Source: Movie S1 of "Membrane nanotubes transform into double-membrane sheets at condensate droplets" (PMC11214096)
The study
The authors make cell-free giant unilamellar vesicles filled with a dextran/PEG polymer solution. Raising the outside osmolarity draws water out, which frees excess membrane area and separates the interior into a PEG-rich and a dextran-rich liquid. They study the shapes the excess membrane takes, mostly by confocal and STED fluorescence microscopy.

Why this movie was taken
Strong laser light can oxidise lipids and alter membranes, so this is a control using only low-power transmitted light. Vesicles (with 0.5% ATTO 647N-DOPE, not imaged here) were deflated in bulk with 5-7 mM sucrose (osmolarity ratio about 1.3-1.4) and filmed after incubation. Single greyscale phase-contrast view, 40x/0.65 objective, 20 frames per second, no printed clock; many file frames are repeats. Contrast reflects refractive index: the PEG-rich phase (top) is optically light, the dextran-rich phase (bottom) optically dense. Focus was adjusted by hand in Z during filming, so some changes in appearance are due to refocusing. Scale bar 5 µm. The exact lipid mixture is not stated for this movie.

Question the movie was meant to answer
What, if anything, is visible inside a deflated vesicle never exposed to laser light, and where does it lie?

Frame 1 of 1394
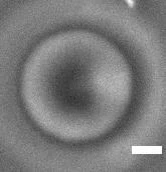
A giant vesicle, a cell-free model of a membrane-bound compartment, holds a PEG/dextran solution inside a single lipid bilayer. The bilayer passes water far more readily than polymer or sucrose, so the raised outside osmolarity has already drawn water out. That concentrates the polymers until they demix into PEG-rich and dextran-rich liquids, and it leaves more membrane than a sphere of the reduced volume needs. A bilayer can barely stretch or compress in area, so the excess must go somewhere: into stronger undulations, a bulged two-droplet shape, or folds, buds and thin tubes. In related PEG/dextran vesicles, tubes form inward and adhere to the interface between the two liquids when both wet the membrane [PMC6465328]. The experiment asks whether any such structure exists without laser exposure, which could oxidise lipids and alter membrane area or curvature.

The vesicle is now intact and nearly circular in outline, about 18 µm across, with no outward buds or tubes resolved. Its interior is optically uneven, with an off-centre darker region beside a lighter one that reaches the membrane. In a plane this far out of focus, two liquids of different refractive index could look like this, and so could one smaller refracting object blurred against the lumen, so neither can be named yet. No internal filament or fold is resolved, and the location of the excess membrane remains open.

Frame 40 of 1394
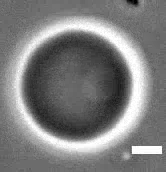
The vesicle probably keeps the same shape and phase arrangement here, because what changes is the depth being viewed. Its outline stays round at about 18 µm, and the contrast of the debris outside flips along with the vesicle's, which points to refocusing rather than swelling, shrinkage or fresh demixing. With the rim now sharp, the lumen is dark inside a bright halo, as expected if the enclosed polymer is optically denser than the sucrose outside.

As the focus passed through, the light region separated into two parts: a rounded, lighter body about 4–5 µm wide, off-centre in the lumen, and a smaller pale spot beside it at the rim, where the lumen's edge looked briefly notched. The spot merged into the halo within about a second, and the body nearly faded as the rim sharpened. The body may therefore lie above or below the widest plane, or simply have little contrast at its own focus. It could be a PEG-rich cap or droplet against the denser dextran-rich liquid, gathered membrane, or a lens effect of a curved interface. No tube or fold is resolved, so the excess membrane is still unaccounted for.

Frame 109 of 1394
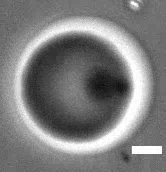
The vesicle probably holds a compact, optically dense liquid body against one side, which this focal depth brings into view. A rounded dark region about 4-5 µm wide, with a smaller lobe reaching toward the rim, emerges close to where the pale body had been. Debris outside reverses contrast over the same few seconds while the vesicle's outline stays constant, so this looks like refocusing through an existing structure, not a droplet forming.

Dextran-rich liquid is the likeliest content: it is the denser phase and should settle low in the vesicle. Its off-centre position would fit a droplet resting on and partly wetting the membrane, but a projected view cannot prove contact. My earlier PEG-rich reading now looks less likely, because the pale body may be this same droplet seen out of focus. The small lobe could be the droplet's edge, a second droplet or gathered membrane. No individual tube or fold is resolved, so the excess area remains unlocated.

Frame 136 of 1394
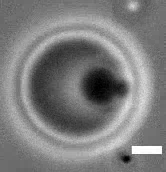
The vesicle appears to keep its internal arrangement over about a second: the dense body and its side lobe hold their positions while focus shifts toward them. They sharpen as the rim breaks into diffraction rings, so they probably lie away from the widest plane. The main body now measures about 6 µm, larger than my earlier 4-5 µm, and the lobe, 2-3 µm wide, reaches close to the membrane.

A nearly round outline fits a liquid droplet minimising its interface, and dextran-rich liquid remains likely, though contrast that reverses with focus cannot prove it. The persistent notch between body and lobe is informative: two droplets of the same liquid in open contact should round up into one, even at the low interfacial tension of PEG/dextran. The lobe may therefore sit at another depth, be separated by membrane, or be gathered membrane itself. No individual tube or fold is resolved.

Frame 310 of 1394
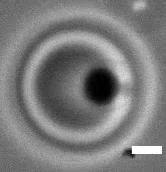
The vesicle most likely keeps its two-liquid arrangement over these roughly nine seconds, while focus moves farther from the rim and toward the dense body. The body stays in place at about 6 µm and its edge sharpens, as the rim's diffraction rings broaden and separate without any clear change in vesicle size. A smooth, round edge fits a liquid droplet shaped by interfacial tension, probably dextran-rich, although the curved interface could also darken it by acting as a lens.

The side lobe fades gradually, leaving a grey gap in the bright ring. This favours my earlier option that it lies at another depth, probably nearer the rim plane, and at or close to the membrane. Fusion into the droplet is less likely: it should finish faster and would not leave that gap, though adding so small a volume would barely enlarge the body. Gathered membrane remains possible, but no tube or fold is resolved.

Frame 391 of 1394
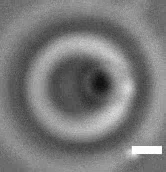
The vesicle's two liquids probably stay where they are over these roughly four seconds, while focus moves past the dense body. Its dark region narrows from about 6 to 3 µm and softens with little sideways movement, but this is unlikely to be a droplet dissolving. A sphere shrinking that much would lose nearly 90% of its volume, and demixed polymers should not remix without water returning. Debris outside flips from dark to bright as the rim's rings broaden, which supports refocusing. The narrowing shadow fits a curved droplet refracting light, so 6 µm may not be its true diameter. The faint arc around the dark core is probably diffraction, not a membrane shell.

The gap left by the side lobe fills, and a bright spot appears there at the rim. This contrast reversal strengthens the case for a separate small structure at or near the membrane, either a minor droplet or gathered membrane. No fold or tube is resolved.

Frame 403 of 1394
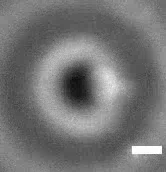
The vesicle's liquids probably stay in place over this 0.6 s, with the focus moving further past the dense body. Its dark core fades where it lies and a bright patch replaces it near the rim, while a separate dark crescent deepens across the lumen into an oval about 5 µm wide. No dark body crosses the space between them. The droplet also could not plausibly wander that far: even in water, a body about 6 µm across would need about a minute to diffuse 4 µm, and polymer would slow it further. The change comes in abrupt steps as the rim rings broaden and outside debris blurs, which fits hand focusing.

The dark oval is therefore probably the vesicle's own defocused shadow, indented by the refracting body, not a new dextran-rich droplet. The bright patch recalls the earlier pale body, supporting one off-centre structure whose contrast reverses with focus. The side lobe now blends into it, so droplet and gathered membrane remain indistinguishable, and no tube or fold is resolved.

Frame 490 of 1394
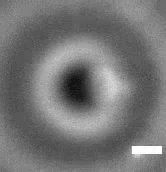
The vesicle most likely keeps its liquids and membrane in place over these roughly four seconds, because the whole sequence of changes runs forward and then retraces itself. The dark oval shrinks and vanishes while the bright patch beside it strengthens, then a single bright spot about 7 µm wide fills the middle. The same stages then return in reverse, ending close to the starting pattern. Demixing, droplet fusion or osmotic swelling would hardly undo themselves so exactly without any change in the outside solution, whereas turning the focus out and back would.

This strengthens the reading of the dark oval as an optical shadow. Light bent and diffracted by the whole vesicle probably makes the central dark and bright spots, while the off-centre body adds the patch, which returns on the same side each time. That body is therefore stable over seconds. These planes are too defocused to tell droplet from gathered membrane, and the excess area remains unlocated.

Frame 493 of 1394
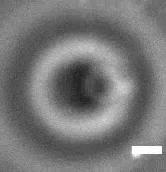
The vesicle's liquids almost certainly stay put over this 0.15 s, while focus continues back toward the vesicle. Even in water, a droplet about 6 µm across would diffuse only about 0.2 µm in that time. Yet the dark shadow spreads from about 6 to 9-10 µm wide, and the bright patch shrinks to a spot near the rim, as the surrounding rings contract.

A small, faint dark spot reappears within the shadow, on the same side as the dense body. With the rim spot beside it, this recalls the pattern seen about five seconds ago, when focus was passing beyond that body. Its return near the same place supports a persistent, off-centre refracting body, probably dextran-rich liquid, rather than a new droplet. The rim spot again stands apart from it, which modestly favours the side lobe as a separate structure at or near the membrane. Minor droplet and gathered membrane both remain possible, and no tube or fold is resolved.

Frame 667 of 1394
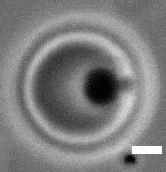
The vesicle's dense body and side lobe survive the whole focus excursion, but they do not stay rigidly placed. The body re-emerges first and reaches about 6 µm within three seconds, then the lobe reappears beside it, pointing about the same way as before the excursion. Debris outside flips back from bright to dark as the rim rings narrow, so this is refocusing, and the body did not re-form by fresh demixing.

Over the next five seconds the focus is nearly steady, yet the lobe slides along the rim one way while the body shifts slightly the other, each by about 0.4 µm. The line from body to lobe swings by about 10°. That is small enough for thermal motion, and it means the two can move past each other rather than being one rigid object.

The lobe's return rules out my earlier option that it had fused into the droplet. It now looks like a short bridge, 2-3 µm long, spanning the space between body and rim and interrupting the bright ring. A liquid neck of that shape should round up quickly unless something holds it open, so it may be gathered membrane or a small droplet at another depth, with overlap making it look continuous. A lobe that slides along the rim would fit a site joined to or held near the fluid membrane. No tube or fold is resolved.

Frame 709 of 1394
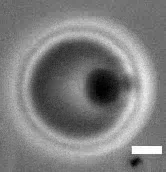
The vesicle probably keeps both its liquids and its membrane in place over these two seconds, while the focus moves back toward the rim. The outer rim rings draw closer together, with most of the change coming in a late step, but the dense body stays within about 0.3 µm of its place as its edge softens.

The side lobe responds differently: it darkens and looks more like a rounded spot about 2 µm wide as the body blurs. This supports my earlier view that it lies nearer the widest plane than the body does, at or near the membrane. The bridge I described was therefore probably overlap between two structures at different depths, and a liquid neck now looks less likely. A small droplet or gathered membrane would both fit.

A particle outside drifts about 1 µm in the same time, as expected for something small and free in dilute sucrose. The body's stillness could reflect its size, viscous polymer or membrane contact. No tube or fold is resolved.

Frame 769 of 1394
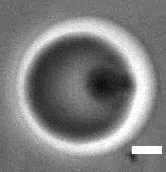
The vesicle probably keeps its liquids and membrane in place over these three seconds, while focus continues toward the widest plane. The rim rings merge into one bright halo around an unchanged outline of about 18 µm, and the dense body pales and blurs. Its darkest point shifts by about 0.6 µm, which could be either focus or slight motion.

The side lobe stays dark until it nearly matches the body, further supporting its position nearer the widest plane. The halo now runs unbroken past it, so the lobe probably lies inside the vesicle against the membrane, and the earlier gap in the ring does not imply an outward bud.

A bilayer only about 4 nm thick delays light very little, so a patch this dark would need many stacked or bundled bilayers. A small dextran-rich droplet would produce it more easily, modestly favouring that reading. A lone tube or fold could be too faint to show in these planes, and none is resolved.

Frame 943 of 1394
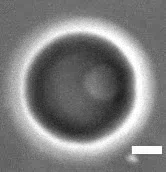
The vesicle most likely keeps its liquids and membrane where they are over these nearly nine seconds, while focus crosses the widest plane and continues to the other side. After a steady start, the dense body fades, the side lobe lingers a little longer, and a pale body about 5.5 µm wide appears in the body's place. Its similar size and position make it probably the same structure with reversed contrast, strengthening my later reading of the early pale body. Debris outside turns from dark to bright in the same period and the vesicle's outline stays constant, arguing against mixing or exchange of liquids.

The lobe's fading with focus weakens my argument from its darkness, which does not measure its thickness alone. A dextran-rich droplet still explains the rounded body, but a membrane sheet or tube cluster at a liquid interface is possible too. No single fold or tube is resolved, so the excess membrane remains unlocated.

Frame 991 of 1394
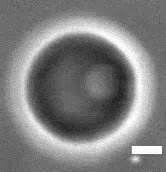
The vesicle keeps its liquids and membrane essentially unchanged over these 2.4 s. The pale body stays off-centre and roughly 5-6 µm across, while the halo broadens and dims slightly, fitting a small change of focus. The body's stillness does not prove attachment: in water such a droplet would diffuse about 0.8 µm in this time, and much less in viscous polymer.

A compact sphere of this size would hold at most about 4% of the vesicle's volume, so I was too quick to treat it as the main dextran-rich phase. It could be a minor droplet, or membrane gathered where the two liquids meet. If the vesicle began spherical, an osmolarity ratio of 1.3-1.4 means it lost 23-29% of its volume, so about 195-255 µm² of membrane would be spare. A flat double-membrane disc as wide as the body would store only about a fifth to a quarter of that, so even that speculative reading would leave most of the excess unlocated. No edge, fold or tube decides the matter here.

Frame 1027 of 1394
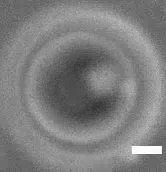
The vesicle probably keeps its liquids and membrane in place over these 1.8 s, while focus moves farther beyond the widest plane. The halo widens and dims early, changes little for a while, then splits abruptly into rings as debris outside blurs, which fits hand focusing and not water loss.

The pale body stays about 5 µm wide and stands out more strongly. It shifts by roughly 1 µm, much of it in the last 0.3 s; a droplet this size would diffuse only about 0.3 µm in that time even in water, so the shift is probably mostly optical. A second pale spot, 2-3 µm wide, emerges at the rim where the side lobe had been. With a darker gap between them, the two now look like pale counterparts of the dense body and lobe, which supports two lasting, separate structures. Their matching contrast allows similar material, but does not distinguish dextran-rich droplets from gathered membrane. No tube or fold is resolved.

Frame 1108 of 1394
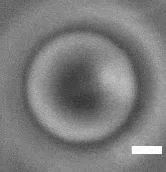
The vesicle most likely keeps both liquids and its membrane in place over these four seconds, since the changes run out and then retrace themselves. The dark shadow in the lumen shrinks to about 3 µm and vanishes in two seconds, leaving a pale disc about 13 µm wide. The shadow and the 18 µm disc then return, as they would if the focus moved out and came back. A vesicle shrinking that far would have to expel over half its volume as water and then take it back, with no osmotic cause.

This excursion is not a repeat of the first. There the light gathered into one very bright central spot about 7 µm wide, whereas here it spreads into a dim, broad disc. A vesicle optically denser than the sucrose outside acts as a converging lens, bringing light to a spot on one side and not on the other, so the two excursions most likely lie on opposite sides of the widest plane. The view ends close to that of the first frame, which suggests that filming began on this side.

The pale patch returns on the same side, again supporting a lasting off-centre structure, but body and lobe now blend together. Droplet and gathered membrane remain indistinguishable, and no tube or fold is resolved.

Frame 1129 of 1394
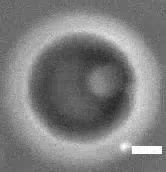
The vesicle most likely keeps its liquids and membrane in place over this second, while focus returns toward the widest plane in abrupt steps. The blended patch separates into the pale body, about 4-5 µm wide, and a smaller spot at the rim, which then fades into the sharpening halo. The two reappear in their earlier arrangement, so blur had merged them and the droplet had not fused with the lobe.

The lumen's edge looks notched beside the spot for about half a second, then nearly smooths as the rim sharpens. The same notch and spot appeared at this depth in the first seconds, so it is probably the spot's light overlapping the rim, not a membrane invagination opening and closing.

The body returns pale here but returned dark after the first excursion, which agrees with the two lying on opposite sides of the widest plane. Droplet and gathered membrane both still fit, with no tube or fold resolved.

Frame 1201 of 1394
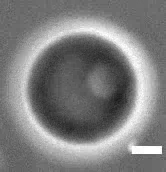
The vesicle most likely keeps its liquids and membrane in place over these 3.6 s, while focus moves in until the rim is sharpest and then part of the way back out. The pale body fades in just over a second, a dark patch reaching the rim replaces it, and the pale body then returns about 5 µm wide and within roughly 0.3 µm of its old place. Demixing and dissolution would not retrace so neatly, so this strengthens the case that the pale and dark bodies are one lasting structure.

In phase contrast, material that stays darker than an already dark lumen near focus is probably optically denser than its surroundings. Dextran-rich liquid fits, but so does packed lipid. The dark patch probably combines the body and the side lobe, and their overlap does not prove membrane contact.

The rim stays smooth beside the lobe, supporting an optical origin for the earlier notch. No tube or fold is resolved, so the excess area remains unlocated.

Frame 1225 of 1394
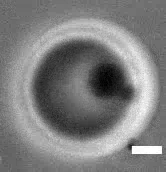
The vesicle keeps its internal structure over this 1.2 s, while focus crosses the widest plane and returns to the side where the body looks dark. The pale body fades as the rim sharpens. A dark patch then appears within about 0.2 s and resolves into a body about 6 µm wide and a lobe about 2 µm wide. Debris outside flips from bright to dark, so this is one lasting structure again reversing contrast. The body's roughly 1 µm shift toward the rim is too quick for droplet diffusion and is probably optical.

The pair has, however, rearranged since it was last dark, about 19 s ago. At similar focus, the line from body to lobe then ran nearly straight out to the rim; now it is turned by about 25-30°, with body and lobe each displaced by roughly 0.7 µm in opposite directions. Thermal motion could do this in that time: a free 6 µm sphere in water would also turn by about 25-30°, though polymer would slow it. A lobe free to slide in fluid membrane fits, and a rigid fixed mount does not.

The lobe's tip stays where the sharp rim had been, even as the lumen's blurred edge contracts around it, which supports an attachment inside the membrane rather than an outward bud. Roundness does not prove a droplet, because a double-membrane sheet would also round up to shorten its tightly bent edge. Neither reading is settled, and no single fold or tube is resolved.

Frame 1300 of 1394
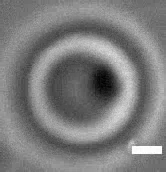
The vesicle most likely keeps its liquids and membrane in place over these 3.75 s, while focus moves beyond the body and then partly back. The body first sharpens as a round, very dark disc while the lobe fades to a gap in the inner ring. Within about 0.6 s the body then narrows from over 5 to about 3 µm, a bright spot replaces the lobe, and debris outside flips to bright. By the end the body is 4-5 µm wide again and the spot has faded. A droplet would not lose most of its volume and regain it within about a second.

The lobe goes from dark to grey gap to bright spot, as in the first excursion, which again supports a lasting structure at or near the membrane. I leaned too hard on its early fading as evidence of depth, because a smaller object also reverses contrast over a shorter focal distance. Droplet and gathered membrane both still fit, with no single tube or fold resolved.

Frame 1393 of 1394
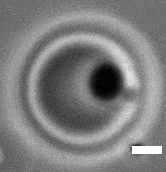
The vesicle ends with its internal structure intact and most likely still throughout these 4.7 s. Focus returns toward the body within the first 0.75 s and then barely changes. In that quick step the body sharpens into a round, very dark disc about 6 µm wide, the lobe reappears as a grey bridge to the rim, and debris outside flips to dark. Then, for nearly four seconds, body and bridge hold together while the outside particle wanders slightly.

So a compact, off-centre structure reaching toward the membrane exists without laser exposure, and light-driven lipid oxidation is not needed to make it. Its identity stays open. A dextran-rich droplet would explain the strong darkness more easily than one double-membrane sheet, which delays light very little. A sheet still joined to the outer membrane by a neck would explain the bridge and its persistence. Depth overlap could also produce that bridge, and the excess membrane was never directly resolved.

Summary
The vesicle is a cell-free compartment in which water loss couples two processes: the polymers concentrate and demix into PEG-rich and dextran-rich liquids, and the membrane gains area it must store. Deflation was done before filming, so neither process is seen happening.

Over about 70 s the vesicle kept a round outline about 18 µm across and held one off-centre structure in two parts, a body and a smaller lobe at the rim. Both looked pale in the first seconds, the body emerged dark by about 5 s, and contrast reversed repeatedly as focus changed. The two large focus excursions most likely went to opposite sides of the widest plane. Dark body and lobe were clear near 35 s, pale near 55 s and dark again at 70 s. Their repeated return argues against dissolution, fusion or fresh demixing. The structure lasted but did not stay rigid: the lobe slid along the rim relative to the body. No fold, tube or liquid interface was resolved.

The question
The movie answers partly. A vesicle reported as never laser-exposed contains a compact, rounded structure about 6 µm wide, off-centre inside the lumen, with a smaller lobe or bridge reaching the rim. Frames 709 and 1393 show this best. Frames 391 and 1108 show it altered by defocus, and frame 1 is too blurred to define it. Laser-driven oxidation is therefore not needed for such a structure, at least in this one vesicle.

Its identity and height are not settled. It could be membrane, such as a double-membrane sheet joined to the outer membrane and lying at the PEG/dextran interface, or a minor dextran-rich droplet. In the same study's Movie S2, filmed with labelled membrane, a tube turns into a round sheet about 5 µm wide beside a bright membrane cluster at the vesicle edge, which makes the membrane reading plausible by its shape and size. The strong darkness is easier to explain with a droplet. The interface itself was never identified, so a location there remains inference.

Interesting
1. The lobe moves relative to the body. Comparing frames of closely matched focus, the line from body to lobe turned about 10-15° one way between 10 and 34 s, then nearly 40° the other way by the end. From frame 664 to 1393 the lobe shifted about 1.5 µm along the rim and the body about 0.9 µm the opposite way. I am fairly sure this is real motion, because the early swing began while focus was nearly steady. A joint sliding in fluid membrane, or thermal rotation of the body, could do this. Fixed-focus tracking would separate them.

2. The body and lobe persist side by side without rounding into one. A membrane neck could hold them together, or they could overlap at different depths. Confidence in a neck is low. Low-dose confocal stacks with labelled membrane and dextran, taken after transmitted-light filming, would distinguish these.

3. The body could store much of the spare area if it were a cup. A flat double-membrane disc 6 µm wide holds about 57 µm², but a nearly closed double-membrane shell about 226 µm², within my rough estimate of 195-255 µm² spare. This is speculative and assumes spherical shapes. Three-dimensional membrane imaging during graded deflation and reinflation would test it.

